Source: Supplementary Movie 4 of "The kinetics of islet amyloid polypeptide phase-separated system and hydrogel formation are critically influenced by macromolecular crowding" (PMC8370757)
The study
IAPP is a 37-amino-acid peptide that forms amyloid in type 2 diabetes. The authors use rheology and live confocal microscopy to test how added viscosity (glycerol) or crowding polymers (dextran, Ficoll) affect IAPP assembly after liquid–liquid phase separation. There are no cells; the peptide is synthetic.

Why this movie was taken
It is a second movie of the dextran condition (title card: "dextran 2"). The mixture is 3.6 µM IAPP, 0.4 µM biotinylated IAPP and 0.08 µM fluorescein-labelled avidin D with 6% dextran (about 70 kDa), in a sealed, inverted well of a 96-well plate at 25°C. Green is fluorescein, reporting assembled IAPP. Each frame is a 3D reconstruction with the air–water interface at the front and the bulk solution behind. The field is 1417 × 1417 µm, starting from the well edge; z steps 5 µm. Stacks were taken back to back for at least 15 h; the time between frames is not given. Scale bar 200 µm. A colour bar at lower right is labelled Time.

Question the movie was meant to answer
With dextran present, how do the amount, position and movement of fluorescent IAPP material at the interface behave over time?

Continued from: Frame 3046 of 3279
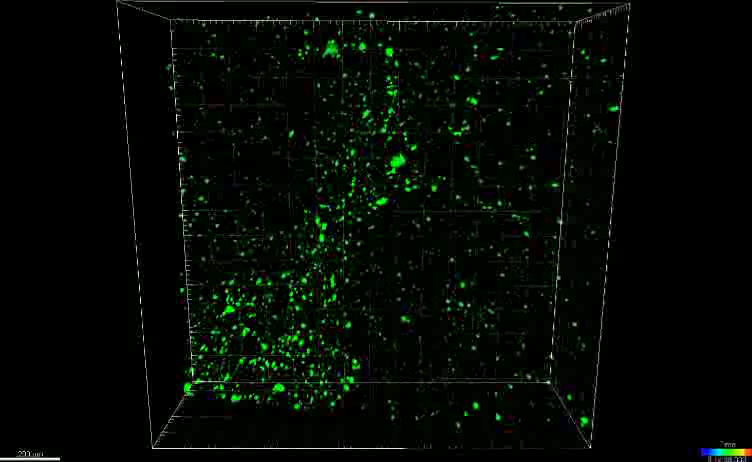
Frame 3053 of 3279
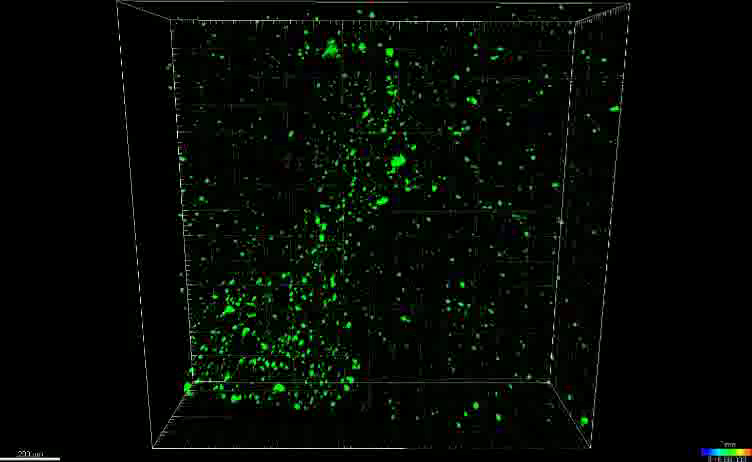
The IAPP bodies remain at rest, with no resolvable drift, fusion or new assembly. The largest clump, the elongated body below it, the short row in the strand and the bright members of the crowded patch all keep their places.

The isolated body to the right of the patch, which had dimmed and rounded, looks elongated again, and the top clump has regained some brightness and definition. A liquid droplet that had relaxed to a sphere would not stretch back in place without flow, so the earlier rounding and dulling were most likely encoding loss, and should not count as evidence for a liquid state, bleaching or disassembly.

Many faint bodies in and beside the strand vanish together in straight-edged blocks at the same refresh, so the strand's thinning is not peptide dissolving. The larger clumps may be pinned or gelled, but so short an interval cannot test it.

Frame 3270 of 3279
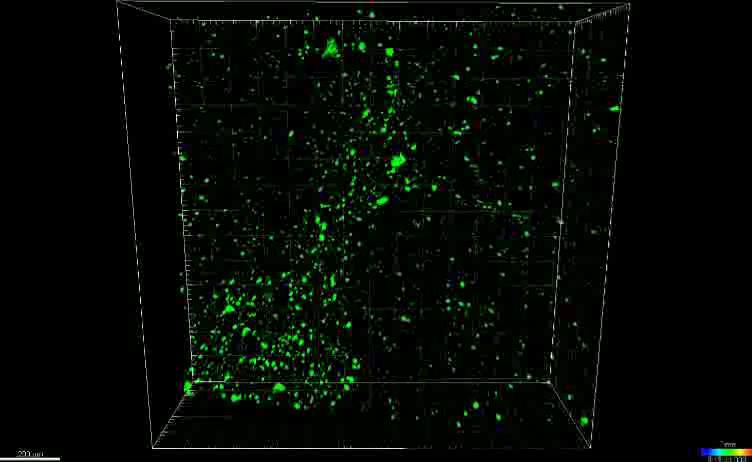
The IAPP bodies end the movie at rest, with no resolvable drift, fusion, new large body or continuous film. The largest clump stays lumpy, the elongated body below it is still about twice as long as wide, and the short row in the strand, the crowded patch and the isolated bodies outside it all keep their spacing.

Many faint bodies along the strand are visible again in their old places, which supports reading their disappearance as encoding loss rather than dissolving peptide. The isolated body right of the patch dims once more without moving, so its signal is not a guide to its state.

The time marker runs on to the end of its scale, so the rest lasted: since about frame 2140 the bodies have been still for roughly a third of the recording, at least 5 h. Free 10 µm bodies should have diffused about 20 µm along each axis in that time, even in dextran. The missing wandering and the lasting irregular shapes together favour gelled or fibrillar clumps, pinned at the interface or linked by a network too faint to see. Where they lie fits one thin, sloping sheet, probably the curved air–water interface. What gathered them there, surface flow, capillary attraction or settling along a sloping meniscus, is not shown.

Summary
Synthetic IAPP leaves solution by gathering into peptide-rich assemblies, and fluorescein-avidin reports where its biotinylated fraction concentrates. From other work, IAPP adsorbs at air–water interfaces and gels there, and may demix into droplets first [PMC4989184]; dextran should favour association but slow transport.

At frames 176–253, labelled IAPP formed a few scattered bodies. Some arrived in fast, straight runs and then stopped in a slowly drifting layer. By frame 666 there were many more, through delivery and probably assembly. Between frames 666 and 1079 bodies streamed in from both sides, turned and swept downward, forming a crowded patch; this was the fastest motion of the movie. The sheet then slid toward the lower field edge and packed, while its drift ran down smoothly: the largest body covered roughly 200 µm, then 45 µm, then 10 µm over successive stretches of about 300–400 frames. After about frame 2140 nothing moved resolvably. Bodies stayed discrete and irregular, favouring gelled or fibrillar clumps over freely merging droplets. The time marker advances evenly, so 100 frames is about half an hour or more, given at least 15 h in all.

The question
Amount: visible material rose from a few bodies (frames 176–253) to many (666–1225), total signal more than doubling between 613 and 1225, then rose slowly to a plateau near 2140. It then slipped by less than a tenth by 3061, as bleaching or encoding could cause. Bodies cross the field edges, so this is not net assembly alone. Position: moving bodies lie in one thin, sloping sheet, near the back of the volume on the left and near its front on the right, which fits a curved air–water interface near the well edge. They end as a dense lower-left patch, a strand running upward and sparse bodies elsewhere, without a visible continuous film. Movement: shared slow drift (176–666), convergence and fast sweep (666–1079), decaying slide (1079–2129) and true rest for at least 5 h (2140–3270). The companion dextran movie shows no such sweep, the glycerol movie drifts early and then largely rests, and in the Ficoll movie part of the field is still moving late. The sweep is therefore not a fixed result of dextran. All these movies contain an additive, so dextran's own effect still needs an additive-free control.

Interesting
First, the bodies converged along a line, swept away along it and packed before slowing (frames 666–2129). Surface-tension or thermal flow, capillary attraction, settling along a sloping meniscus in the inverted well, or a contracting network could do this. The convergence is clear; its cause is not. Inert tracer beads at the interface and in the bulk, with and without IAPP, would separate shared flow from peptide-driven motion.

Second, neighbouring bodies crowded without visible fusion, and the elongated body near the largest stayed about twice as long as wide from frame 666 to 3270, well over 12 h. This suggests early stiffening, with good confidence; avidin crosslinking remains an alternative cause of it. Photobleaching recovery, an amyloid dye, and fluorescein attached directly to IAPP would test this.

Third, bodies inside and outside the patch slowed in step and then stayed within a few micrometres for hours (1500–3270), when free 10 µm bodies should have diffused about 20 µm along each axis. Fading flow can explain the slowing but not the missing diffusion, so the bodies are probably held by an interfacial gel too faint to see or by pinning, with moderate confidence. Bead microrheology at the interface and a gentle mechanical nudge would show whether they are linked.

